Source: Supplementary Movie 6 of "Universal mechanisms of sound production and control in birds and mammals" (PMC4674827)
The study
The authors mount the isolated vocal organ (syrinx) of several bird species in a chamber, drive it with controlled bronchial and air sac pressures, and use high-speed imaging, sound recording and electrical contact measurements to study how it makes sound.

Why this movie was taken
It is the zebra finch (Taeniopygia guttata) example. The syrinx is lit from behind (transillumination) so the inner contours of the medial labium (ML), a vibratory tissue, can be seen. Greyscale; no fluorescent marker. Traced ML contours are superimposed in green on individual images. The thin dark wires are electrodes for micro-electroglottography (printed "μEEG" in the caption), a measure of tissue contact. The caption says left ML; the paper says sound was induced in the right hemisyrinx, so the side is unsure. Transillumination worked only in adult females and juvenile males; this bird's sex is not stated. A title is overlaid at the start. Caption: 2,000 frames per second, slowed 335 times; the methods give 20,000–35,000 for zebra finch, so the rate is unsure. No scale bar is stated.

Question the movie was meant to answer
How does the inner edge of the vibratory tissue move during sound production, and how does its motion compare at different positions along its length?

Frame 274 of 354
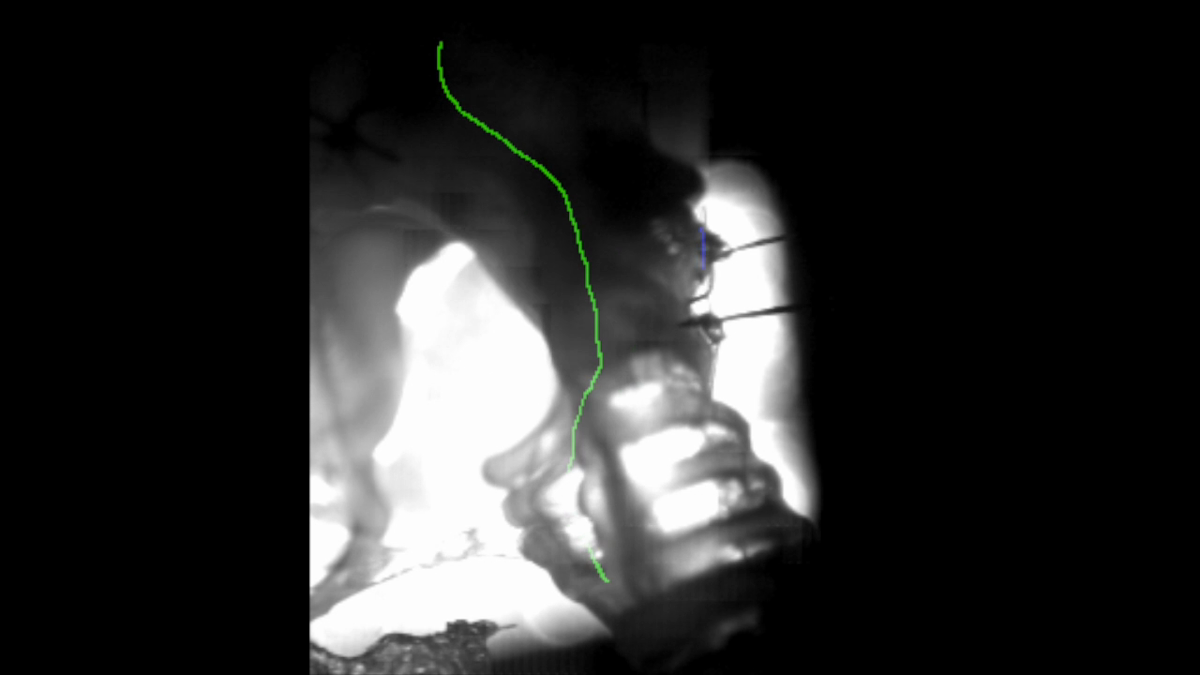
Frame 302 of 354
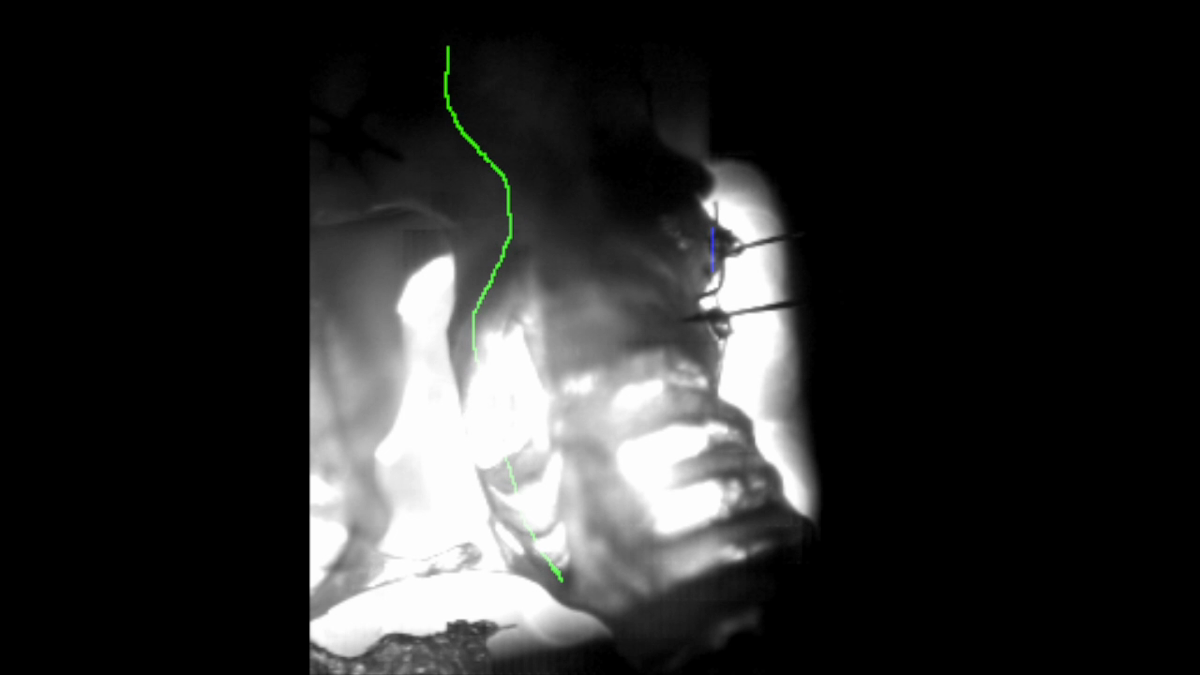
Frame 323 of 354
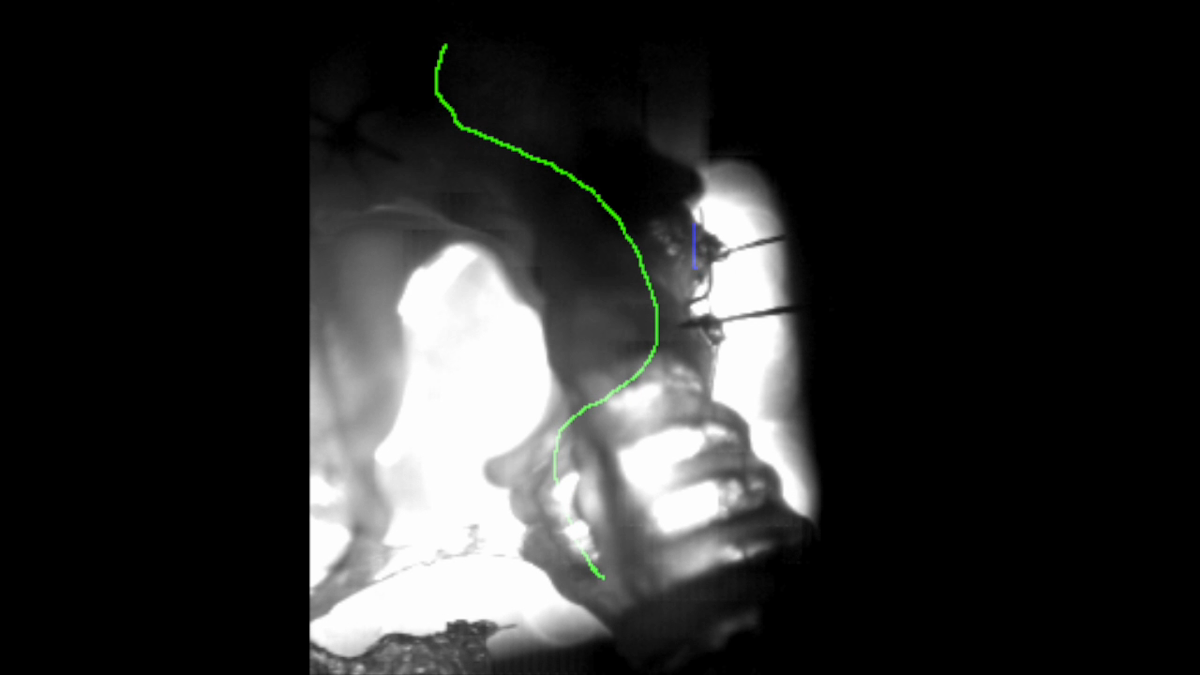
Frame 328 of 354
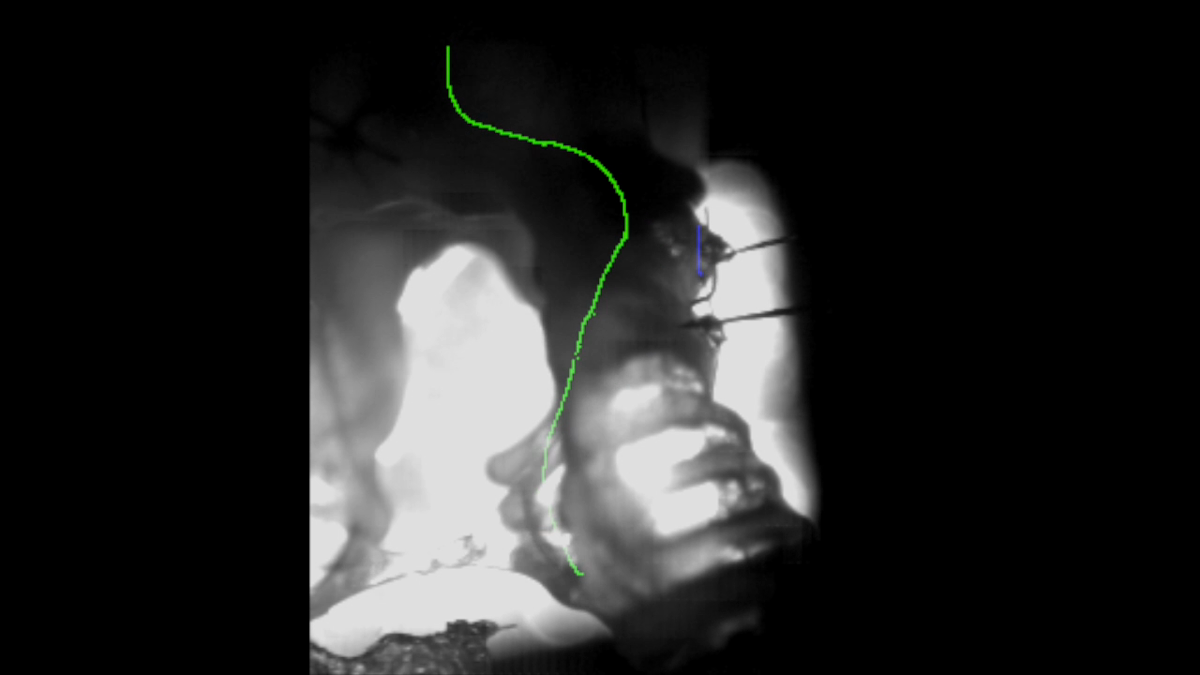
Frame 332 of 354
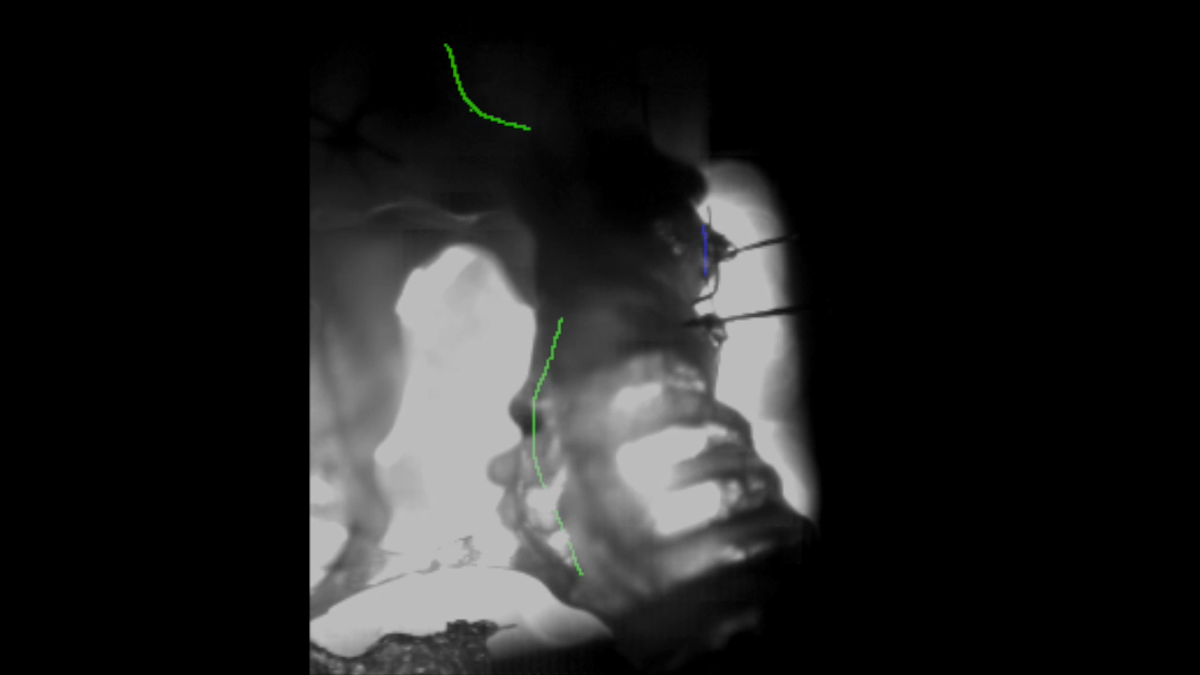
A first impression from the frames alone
Tracheal part of the ML differs between successive cycles while the bronchial wall repeats closely. Seen: the traced pass lags the first pass by about 146 frames, so frames 259-265 and 305-312 show nearly the same late-open phase one cycle (about 47 frames) apart. The visible bronchial wall and window look almost the same, but the tracheal contour is nearly straight at 259-265 and clearly bulged at 305-312. Closing shapes also differ (S-shape with a waist at 272, nearly straight slope at 319). At 344 the remaining tracheal bulge looks at least as large as at 299, at a similar phase. Inference: the downstream ML may be in a growing transient, may alternate between cycles (a subharmonic), or may lag more each cycle while the upstream part stays locked. Only two cycles are traced and the first contours fall in a cross-fade, so tracing error is a real alternative.

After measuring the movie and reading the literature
Hand-drawn outlines differ; tissue images barely do
The green line drawn along the vibrating edge of one zebra finch's voice organ changes shape from one vibration to the next, but the images beneath it hardly change, so the difference most likely comes from drawing an edge by hand in dark tissue.

What cannot be tested comes first. Only two cycles of one bird are traced and fewer than three are filmed. Blind retracing and the sound and muEGG signals for these frames are not available. The cause of the difference is therefore inferred.

The medial labium is a soft lip that swings across the airway once per sound cycle. The first reader saw that the green outline of its tracheal half is nearly straight late in the open phase of one cycle and bulged in the next, and asked whether the lip alternates or is still growing.

The outline does differ: in 7 of 7 image-matched pairs it lies 24-36 px apart.

The traced footage is a replay of the clean footage 146 frames earlier, so images without the line can be compared, with a third cycle. My first comparison matched frames by the tracheal image, which favours agreement. I repeated it with a fixed 48-frame lag taken from the visible edge. Of 16 pairs whose lines lie at least 15 px apart, the image between the lines changes by a median of about 1.4 grey levels (0.83-3.10). With one frame of jitter allowed, 8 of 8 late-open frames fall to 0.82-1.39. When the line moves 15-45 px within a cycle, the medians are 3.3-3.9 in 124 pairs, although 4 of these are also below 1.1. The image thus changes less than such a movement usually brings, but the ranges overlap and other moving tissue contributes to the control.

Two further results point the same way. No edge lies under the line at y=110-240 in the open phase, and each cycle's line fits the other cycle's image as well. The visible lip edge reaches the same extreme within 1 px at y=300 and 320; at y=340 it drifts 2.2 px one way over three cycles.

Hand tracing is stated in the Methods, and inconsistent placement of a weakly visible edge is the likeliest cause (about 0.85). Slow change also exists: the cycle lengthens from 47.8 to 48.8 frames and the best lag shifts by two frames. It is far smaller than the trace difference and may be the pressure ramp. Alternation is unlikely but not excluded; a later study found no period doubling in zebra finch syrinx sound.

The paper does not seem to discuss the difference. Fig. 3d plots two cycles whose closure patches differ in the same sense. If it uses these traces, its tracheal detail carries an uncertainty of tens of movie pixels. This does not test the travelling-wave conclusion, which also rests on kymograph and muEGG delays. The result is a caution about these outlines, not new biology.

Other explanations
1) True alternation of the downstream ML (about 4%). FOR: A-C residuals are often slightly below A-B. AGAINST: the order reverses at frames 126, 141 and 159; B-C is often as small; visible extremes do not alternate at y=300-340. Fewer than three full cycles, so it cannot be properly tested.
2) Growing transient, drift or phase lag (about 5%). FOR: cycle interval 47.8 then 48.8 frames; 2.2 px one-way drift of the edge at y=340; best A-B lag falls from 49 to 47 frames through the late-open phase. AGAINST: these are 1-2 frames or about 2 px, against 22-36 px in the trace. A pressure ramp (Methods) would give such drift.
3) Cross-fade or compositing error (about 3%). FOR: contours at 254-258 lie in a cross-fade and 254 shows a different faint line. AGAINST: the straight line persists to 266, and lines also differ at 279/326.
4) Contours laid on wrong frames (about 3%). AGAINST: traces move in phase with the images in both cycles.

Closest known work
Nearest opened: PMC4674827 (source): same traces, two cycles probably plotted in Fig. 3d, difference not discussed. PMC7979720 (opened at passages): zebra finch syrinx in vitro; no period doubling or other additional bifurcation in acoustic output at physiological pressures; acoustic, not edge shape. What is left as new: only a caution about these hand-drawn tracheal outlines. Not opened: PMC8018220 (subharmonics in ex vivo rabbit larynx, abstract opening) and PMC7010264 (vibration analysis depends on segmentation quality, abstract opening). Elemans 2010 was not found by the search.

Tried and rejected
A 4-5 px smaller open excursion in B (maximum-gradient edge) vanished with a half-height edge. An apparent 47 then 49 frame period partly came from the title fade; full-brightness replay gives 47.8 then 48.8. Edge strength peaking at the trace for y=60-180 is not seen at y=110-240 in the open phase; at y=90 the trace sits on a static border. My first draft said within-cycle controls were 2.6-10.4 levels for 12-41 px; that omitted 265 to 267 (13.5 px, 1.32). For trace moves of 21 px or more that sample gave 2.6-10.4, but the full set in a check reaches down to about 1.0. My first phase matching was circular and was replaced by a fixed lag.

